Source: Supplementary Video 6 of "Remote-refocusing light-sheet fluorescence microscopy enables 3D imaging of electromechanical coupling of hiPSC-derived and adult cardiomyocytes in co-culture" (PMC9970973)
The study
The authors place freshly isolated adult rat left-ventricle cardiomyocytes (adult-CM) on a layer of human induced pluripotent stem cell-derived cardiomyocytes (hiPSC-CM, from the IMR-90 iPS line). They image calcium and movement in 3D with a remote-refocusing light-sheet microscope, varying co-culture time and use of the contraction blocker para-nitroblebbistatin.

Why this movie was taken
It is the example without the blocker, after 1 day of co-culture, recorded without electrical pacing. Green is Fluo-4, a calcium indicator loaded into both cell types (brighter when calcium rises); magenta is CellMask Orange, a plasma membrane stain. Three orthogonal cuts through one volume are shown: YZ (top left, side view), XZ (right) and YX (bottom left, parallel to the coverslip). The orange box marks a region in the adult-CM, the blue box one in the hiPSC-CM. Imaged at 4 volumes per second; the printed clock runs from 0.0 to 14.5 s. Scale bar 20 µm.

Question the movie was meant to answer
Without pacing, what do calcium and cell shape do over time in each of the two cell types, and how do they compare?

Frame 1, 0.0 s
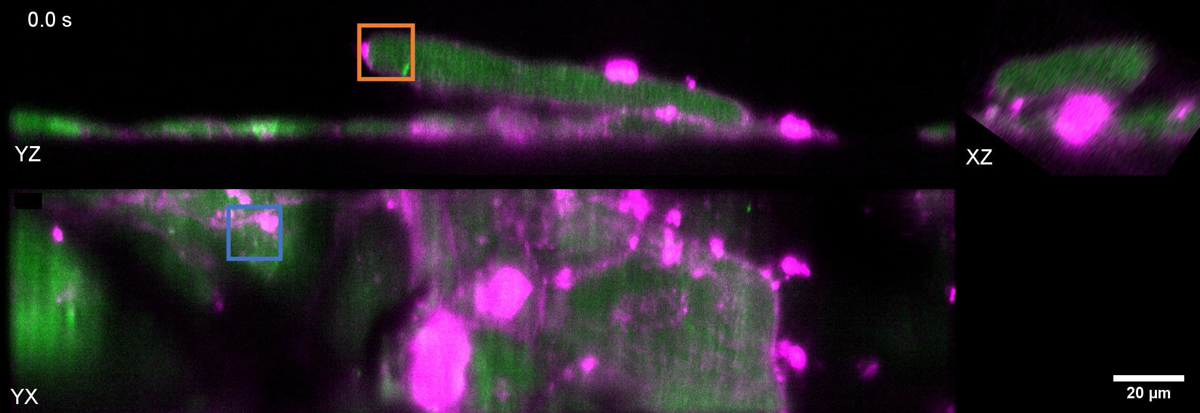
The preparation pairs two kinds of heart muscle cell. A mature rat ventricular myocyte, about 100 µm long, lies on a thin sheet of human hiPSC-CM, tilted so that one end rests near the sheet while the end in the orange box stands free above it. Fine cross-banding along its body fits an ordered sarcomere and T-tubule lattice, while the hiPSC-CM are flat and spread. The intensely CellMask-stained round bodies, one wedged beneath the adult cell, are probably dead or rounded cells.

In both types, depolarisation normally opens L-type calcium channels, ryanodine receptors release more calcium from the sarcoplasmic reticulum, myofilaments shorten, and SERCA and Na/Ca exchange restore rest. hiPSC-CM commonly beat on their own; healthy adult ventricular myocytes, held near rest by strong IK1, usually stay silent unless excited by a stimulus, a coupled neighbour or spontaneous calcium release. Without pacing or blocker, the movie tests whether each type fires, whether their timing matches after one day, and whether calcium rises move the cells.

Now the adult cell is extended, with fairly even, moderate Fluo-4 and no local wave, so it is probably relaxed. Fluo-4 in the boxed hiPSC-CM is also modest. Because brightness also depends on dye loading and cell thickness, one frame cannot establish resting calcium or compare the two types.

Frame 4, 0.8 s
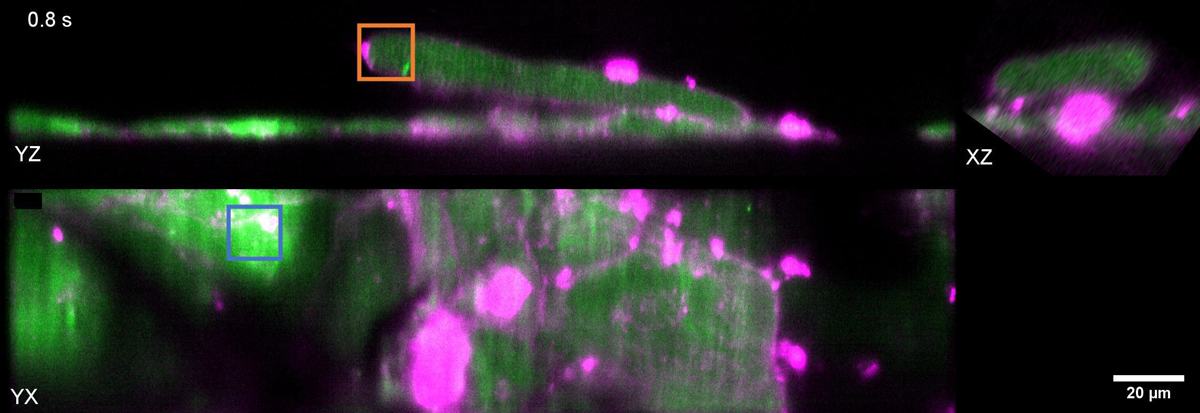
The hiPSC-CM have fired a spontaneous calcium transient, and the adult cell has not followed so far. Fluo-4 in the boxed hiPSC-CM stays near its starting level until 0.5 s, apart from a small creep of about 10% in its lower part, then rises sharply throughout the cell by 0.8 s. Neighbouring hiPSC-CM rise to a degree that follows their place across the sheet rather than their identity: cells along the boxed cell's edge of the field are about half-way up, those on the opposite edge have hardly begun. That gradient probably means the beat started while the volume was being scanned, with the later-scanned cells caught further into their rise. A whole-cell rise within one 0.25 s volume, with no visible travelling front, fits an action potential opening L-type channels and triggering store release, both of which hiPSC-CM transients need (PMC3069979), better than a slow calcium wave. Rising together also suggests cells joined by gap junctions.

The adult cell keeps nearly the same Fluo-4 and length, which argues against tight electrical coupling to this beat, although a brief lag remains possible. The boxed hiPSC-CM barely moves, perhaps because force lags calcium.

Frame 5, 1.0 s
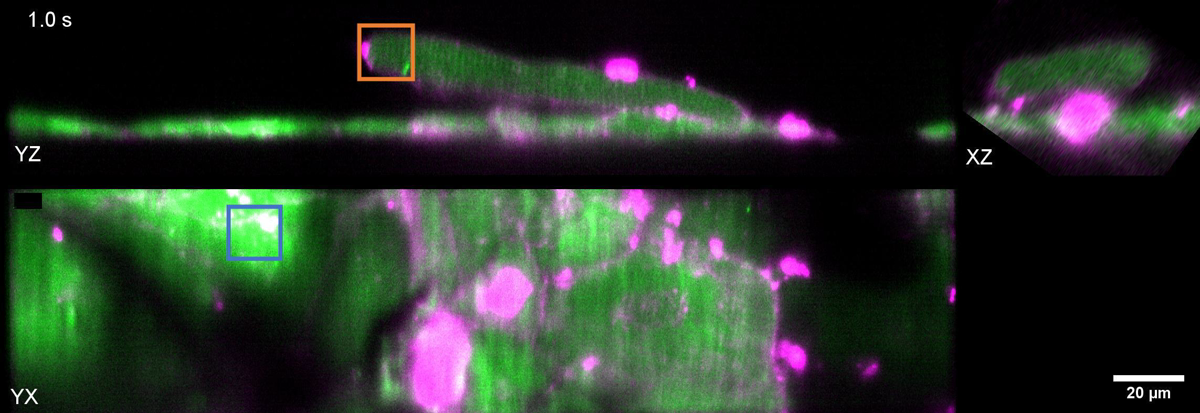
The calcium transient is still building across the hiPSC-CM sheet, with no adult response that can be told apart from the sheet's light. The spread and compact hiPSC-CM below and beside the adult cell have now reached roughly 60 to 90% of their eventual rise, so their weaker signal at 0.8 s was an unfinished rise, not a smaller beat. Cells at the same place across the sheet have risen by the same fraction, and those scanned earlier in each volume trail by about one volume; scan timing therefore explains most of the lag, without slow conduction or a slower cell type. The boxed cell is so bright that much of it is at the display's maximum, so its true level and timing cannot be compared. In other work, missing T-tubules slow the upstroke in hiPSC-CM (PMC5808345), which fits a rise that spans several hundred milliseconds. An oval, probably nuclear zone in one broad cell stays dimmer but rises too.

The adult cell's Fluo-4 rises only a few per cent, more at the end near the sheet, so stray sheet light is a likely source. Its length is unchanged. Bodies on the sheet shift by only about 0.2 µm.

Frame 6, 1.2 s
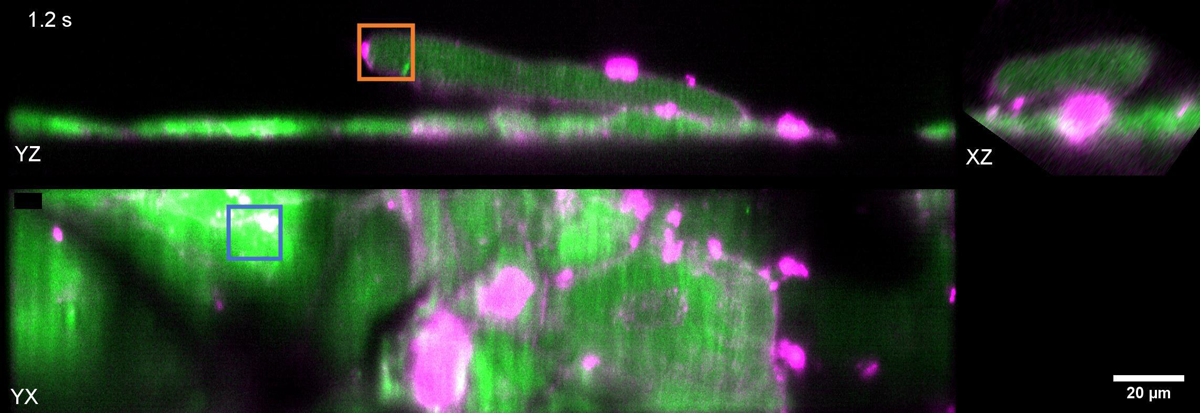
The hiPSC-CM calcium transient is reaching its peak and the sheet has begun to shorten. Fluo-4 still rises in the compact hiPSC-CM under the adult cell, in the one beside the rounded bodies and in the broad neighbour, whose cytoplasm is now about twice its resting brightness, so the broad cell takes a full part in the beat. The boxed cell seems to hold level only because most of it is at the display's maximum; its less bright lower tip is still climbing. All these cells therefore peak within about one volume of each other, which fits one shared excitation with calcium entry and release still matching or exceeding removal.

Bodies on the broad neighbour's outer border have moved inward by about 0.6 µm while the rounded bodies on its other side move about 0.5 µm toward them. Converging movement is what contraction of the cell between them would give.

The adult cell's Fluo-4 is up by about 5% at its free end and more near the sheet, in step with the sheet. The cell-free gap beneath it brightens by as much, so stray light could account for this; a very small transient cannot be excluded. Its lower end is starting to be lifted, without shortening.

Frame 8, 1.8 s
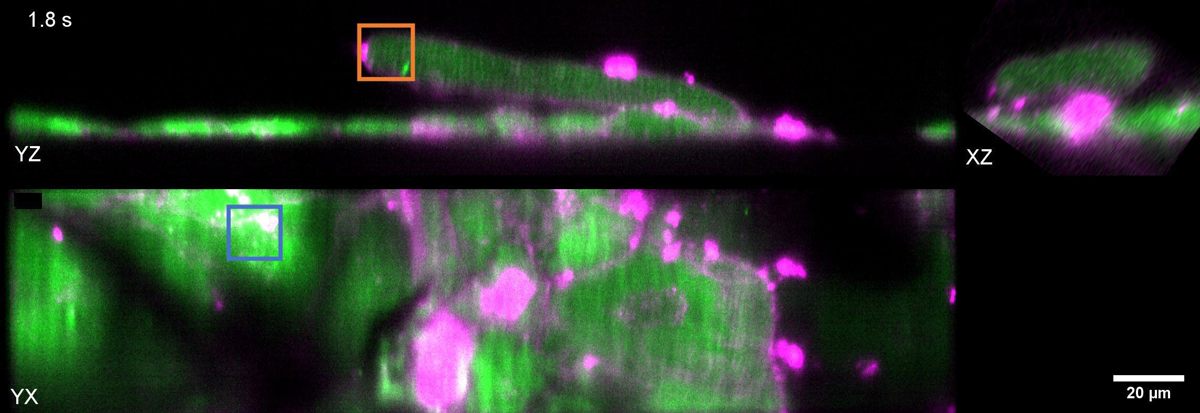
The hiPSC-CM calcium transient is now in its recovery phase while the sheet reaches its greatest shortening. Fluo-4 peaks at 1.2 to 1.5 s in the compact cells and the broad neighbour, and by 1.8 s all three are falling together. The boxed cell falls too, though its brightest part only now drops clear of the display's maximum. This decline, slower than the rise, fits calcium removal by SERCA and Na/Ca exchange, and slow decline is known for hiPSC-CM (PMC5808345).

Bodies on the broad neighbour's outer border now lie about 1.2 µm inward of their resting place, and the rounded bodies on its other side about 1.1 µm toward them, while bodies elsewhere in the field stay put. The sheet is therefore contracting, with shortening that lags calcium by about half a second, as expected if cross-bridges build force slowly against the cells' attachments.

The adult cell is carried along: its whole length slides about 0.3 µm, toward its free end, and the end lying on the sheet lifts by about 1 µm. The shift is the same along the cell, so it is passive, not the adult cell's own contraction. Its small Fluo-4 rise is already fading.

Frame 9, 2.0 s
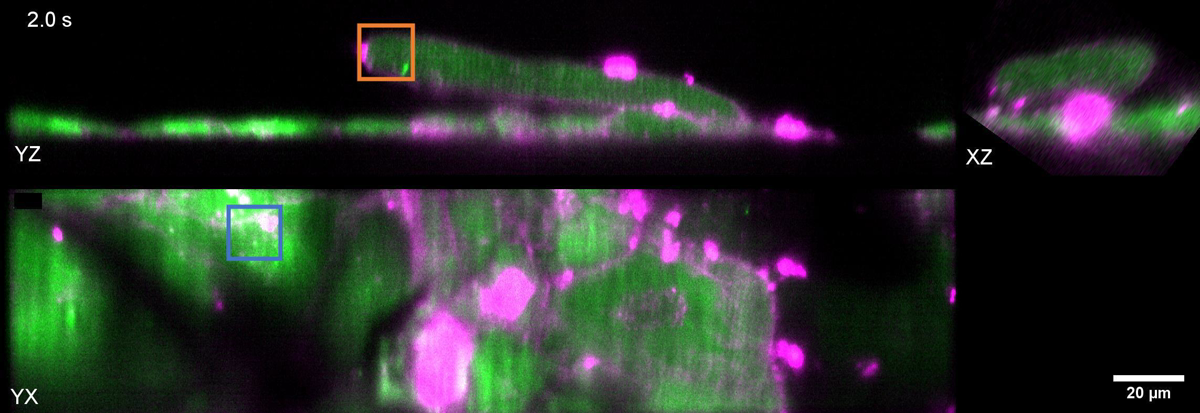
The hiPSC-CM are still clearing calcium while the sheet holds its contraction. Fluo-4 falls in the boxed cell, in both compact cells and in the broad neighbour, which has lost roughly 40% of its rise, much like the compact cell beside the rounded bodies. Each dims fairly evenly across its area, with no retreating front, as expected if SERCA and Na/Ca exchange remove calcium throughout the cytoplasm. All remain bright more than a second after the first rise, so recovery is much slower than onset.

The bodies on the broad neighbour's outer border and the rounded bodies opposite stay displaced toward each other by about 1 µm each. Force is therefore still held although calcium has been falling for half a second, because cross-bridges probably detach only after calcium near troponin has dropped further.

The adult cell reaches its greatest displacement, about 0.4 µm along its whole length, with its banding intact and its length unchanged. The bright speck at the edge of its boxed free end stands out more now; it was there from the start, and it moves with the cell, so this is a change of view rather than calcium release.

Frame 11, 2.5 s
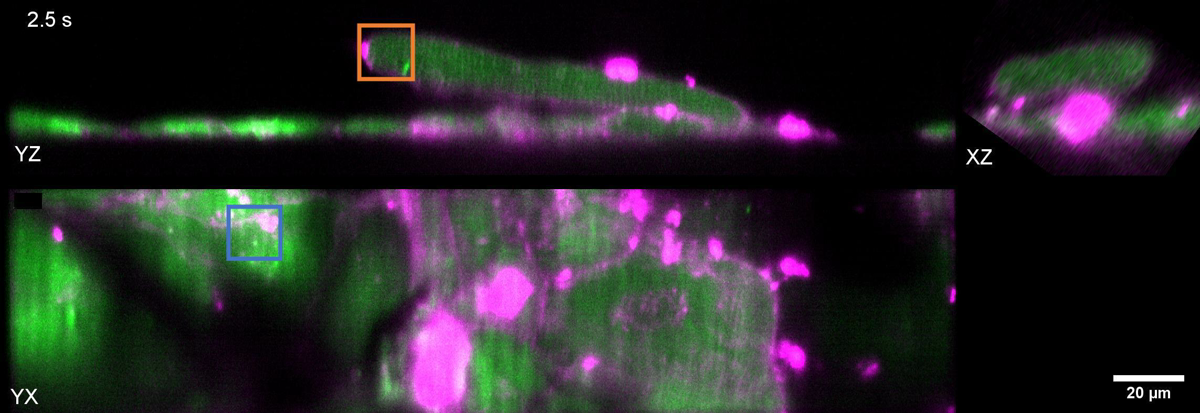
The hiPSC-CM are moving from calcium clearance into mechanical relaxation. Fluo-4 falls again in the boxed cell, in both compact cells and in the broad neighbour. The fall stays even across each cell, so removal is probably continuing throughout the cytoplasm.

As calcium falls, the bodies along the broad neighbour's outer border move outward by roughly 0.8 µm over two volumes, and the rounded bodies on its other side return by about 0.6 µm the opposite way. Both sides move apart together, so the cells between them are re-lengthening, and with the earlier convergence this completes one contraction cycle. As calcium leaves troponin C, cross-bridges detach and elastic elements and attachments restore length. The broad neighbour had a clear transient of its own, so it probably shortened actively, although pull from coupled cells may add to it.

The adult cell slides back and its lower end settles as the sheet relaxes, which confirms that it was being carried. Its faint Fluo-4 rise has gone. The tug of the sheet, about 0.4 µm sideways and 1 µm of lift, triggered no wave or transient.

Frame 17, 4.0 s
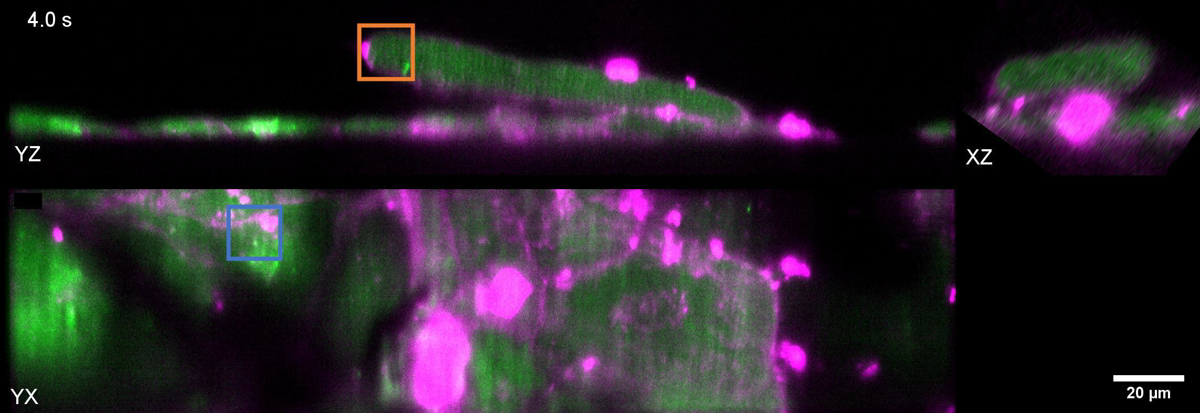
The hiPSC-CM are finishing calcium clearance and returning to diastole, with no second beat yet. Fluo-4 falls steadily from 2.5 s in the boxed cell, its neighbours and the compact cell beside the rounded bodies, in smaller steps after about 3.2 s. A slowing decline is expected as SERCA and Na/Ca exchange have less calcium to remove. The whole transient has lasted over 3 s, though Fluo-4 binds calcium tightly and may itself prolong the tail.

The cells do not return fully to where they began. Most neighbours settle about 5 to 20% above their level before the beat, but the lower half of the boxed cell stays some 30 to 70% brighter, with bright puncta that were less evident before. It may be holding extra calcium in the cytoplasm or in organelles; a slight shift of the cell through the imaged plane could also contribute.

The attached bodies no longer move measurably while Fluo-4 is still falling, so relaxation was largely over by 2.5 s, perhaps because calcium had already dropped below what the myofilaments need.

The adult cell keeps its Fluo-4 level and length from 2.5 to 4.0 s, so no delayed wave follows the sheet's first beat.

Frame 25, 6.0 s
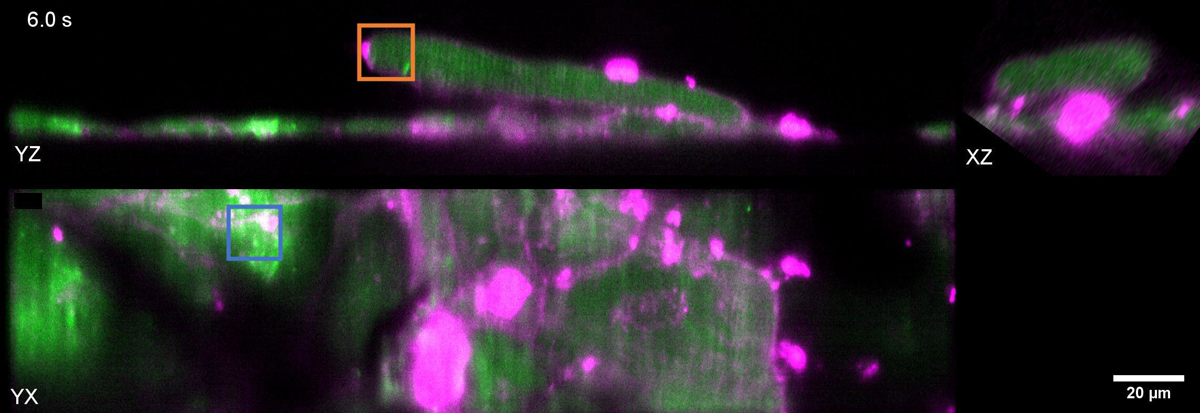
The hiPSC-CM have rested through diastole and are now starting a second spontaneous beat. Fluo-4 in the boxed cell shows no clear change from 4.0 to 5.8 s, so calcium had essentially reached its diastolic level, then jumps by 6.0 s. The interval since the first beat is about 5.4 s once the scan position of each onset is allowed for, or about 11 beats per minute. Slow diastolic depolarisation by funny current, Na/Ca exchange or both, with little IK1 to oppose it (PMC10751953), probably sets this rhythm here or elsewhere in the sheet. No calcium ramp precedes the jump.

The boxed cell's upper part, its neighbours and the upper side of the compact cell under the adult myocyte brighten together, while the boxed cell's lower tip and cells farther across the sheet have not changed. Because the boundary crosses several cells at one line, farther along the scan than in the first beat, the beat probably began later within the volume scan; this does not establish a pacemaker site or conduction direction.

The adult cell shows no jump and keeps its length, with only a slow upward creep of a few per cent in Fluo-4 through the pause. The sheet has not visibly moved.

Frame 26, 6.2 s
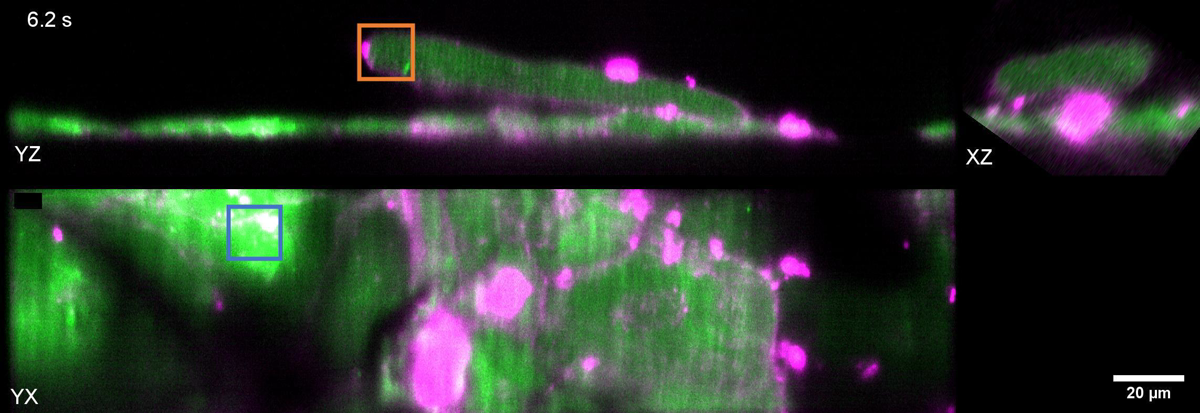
The second beat has now spread across the hiPSC-CM sheet. The boxed cell is bright in Fluo-4 throughout, much of it at the display's maximum, and its lower tip, barely changed at 6.0 s, has caught up. The side view shows the same filling-in along that stretch of sheet. This supports the idea that the patchy start came from a beat beginning during the volume scan, rather than from release confined to one part of the cell. A near-synchronous rise again fits an action potential triggering calcium entry and store release.

The compact cells under the adult myocyte and beside the rounded bodies and the broad neighbour have each made about half to three quarters of their rise, by amounts that again follow the scan. The same cells therefore join both beats, which points to shared excitation, probably through gap junctions.

The attached bodies have moved by no more than about 0.1 µm, as expected if force lags calcium. The adult cell brightens only slightly, about 3 to 4% in mid-cell and 10% next to the sheet, graded with distance from the bright sheet as if by stray light, so it again shows no clear transient of its own.

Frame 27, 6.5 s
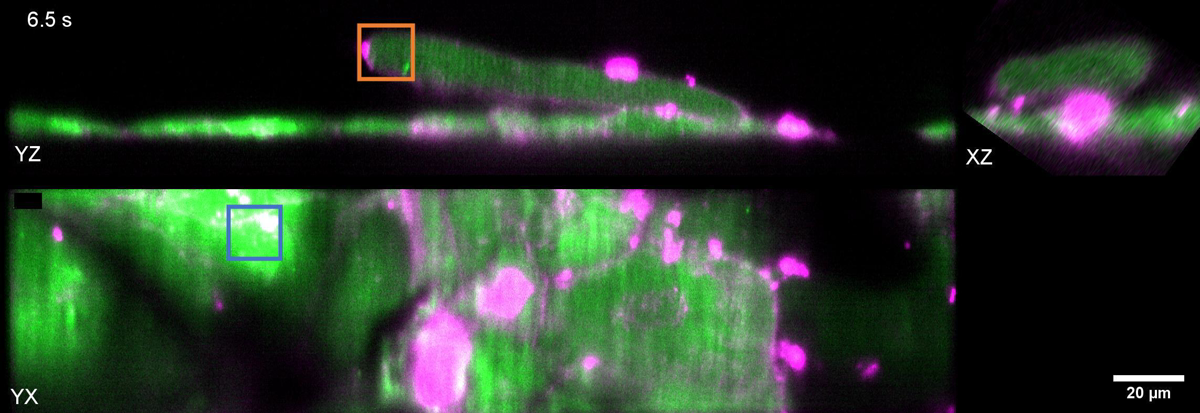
The second hiPSC-CM calcium transient is nearing its peak, and the sheet is starting to shorten. Fluo-4 climbs again in both compact cells and in the broad neighbour, around its dim nuclear zone, all now above 80% of their rise. The boxed cell seems to have levelled off, but most of it is at the display's maximum, so this does not make it earlier than the others. The common rise again fits one shared excitation rather than fast and slow cells.

Bodies on the broad neighbour's outer border have moved inward by about 0.5 µm and the rounded bodies on its other side by about 0.4 µm toward them. This is the same convergence, at the same delay, as in the first beat, so contraction is under way while calcium is still rising.

The adult cell's length is unchanged, and its lower end is again beginning to be lifted with the sheet. Its Fluo-4 is slightly raised in step with the sheet, as in the first beat, without the large, whole-cell jump expected of an excited adult myocyte.

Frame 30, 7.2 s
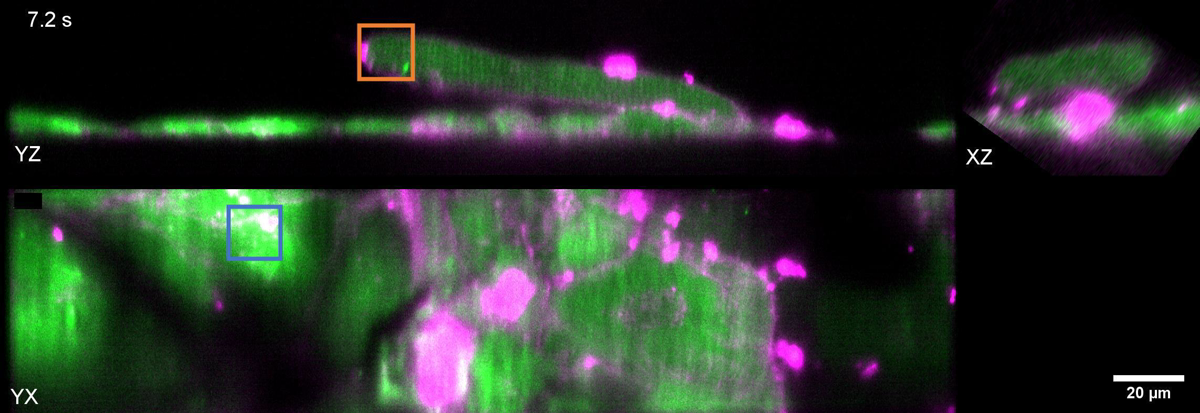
The hiPSC-CM sheet passes its second calcium peak and begins clearing calcium while it shortens fully. Fluo-4 in the compact cells and the broad neighbour peaks at 6.8 s, then dims at 7.0 and 7.2 s by similar proportions. The boxed cell is also slightly lower by 7.2 s as it drops clear of the display's maximum.

From 6.5 to 7.2 s, bodies on the broad neighbour's outer border move further inward, to about 1.3 µm from rest, and the rounded bodies on its other side to about 1.1 µm, toward them. Converging edges argue against drift, and the size and delay repeat the first beat closely. Movement continues as Fluo-4 starts to fall, probably because cross-bridges build force slowly against the cells' attachments.

The adult cell is again carried passively: its whole length slides by about 0.3 to 0.5 µm and the end lying on the sheet lifts by about 1 µm, while its banding and length are unchanged. The contraction beneath therefore reaches the adult cell mechanically, without a visible electrical or calcium response. The speck at its free end brightens again at this same point in the movement.

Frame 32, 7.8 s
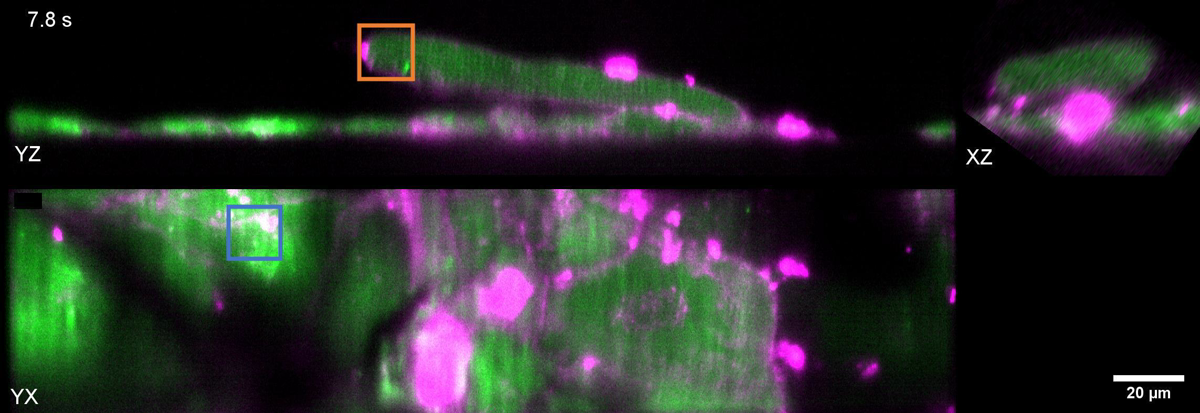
The hiPSC-CM sheet has moved from contraction into relaxation while still clearing calcium from the second beat. Fluo-4 falls at both steps in the boxed cell, in the compact cells under the adult myocyte and beside the rounded bodies, and to a similar degree in the broad neighbour. As in the first beat, each cell dims broadly.

The bodies on the broad neighbour's outer border move back outward by roughly 0.8 µm, mostly after 7.5 s, while the rounded bodies opposite return by about 0.6 µm the other way. This re-lengthening comes about 1.5 s after onset, matching the first beat's timing. Its return while Fluo-4 is still elevated suggests that calcium at the myofilaments has dropped enough for cross-bridges to detach, although slow dye unbinding could exaggerate the remaining calcium.

The adult cell slides back to its resting position and its lower end settles with the sheet, keeping its length. It shows no wave or transient after being moved.

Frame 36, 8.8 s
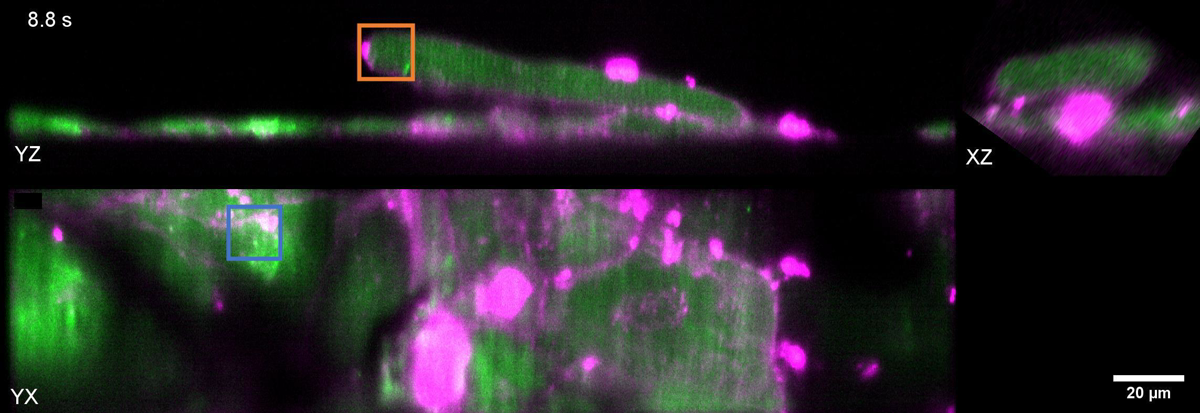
The hiPSC-CM sheet is finishing its second relaxation and clearing the remaining calcium toward diastole. Fluo-4 falls steadily in the boxed cell and its neighbours, with smaller steps after about 8.2 s, and the compact cell under the adult myocyte dims too. As after the first beat, recovery is slowing well over two seconds after onset, so the removal rate looks like a stable property of these cells, probably set by limited SERCA uptake plus Na/Ca exchange. The bright puncta in the boxed cell persist as the cytoplasm around them dims, again suggesting trapped dye.

Bodies at opposite edges of the broad neighbour settle apart by no more than about 0.5 µm, so its re-lengthening is nearly complete while calcium is still falling.

The adult cell's Fluo-4, length and banding are unchanged. No delayed wave follows either beat, consistent with a stable store and strong IK1, though silence alone cannot show that the cell remains excitable.

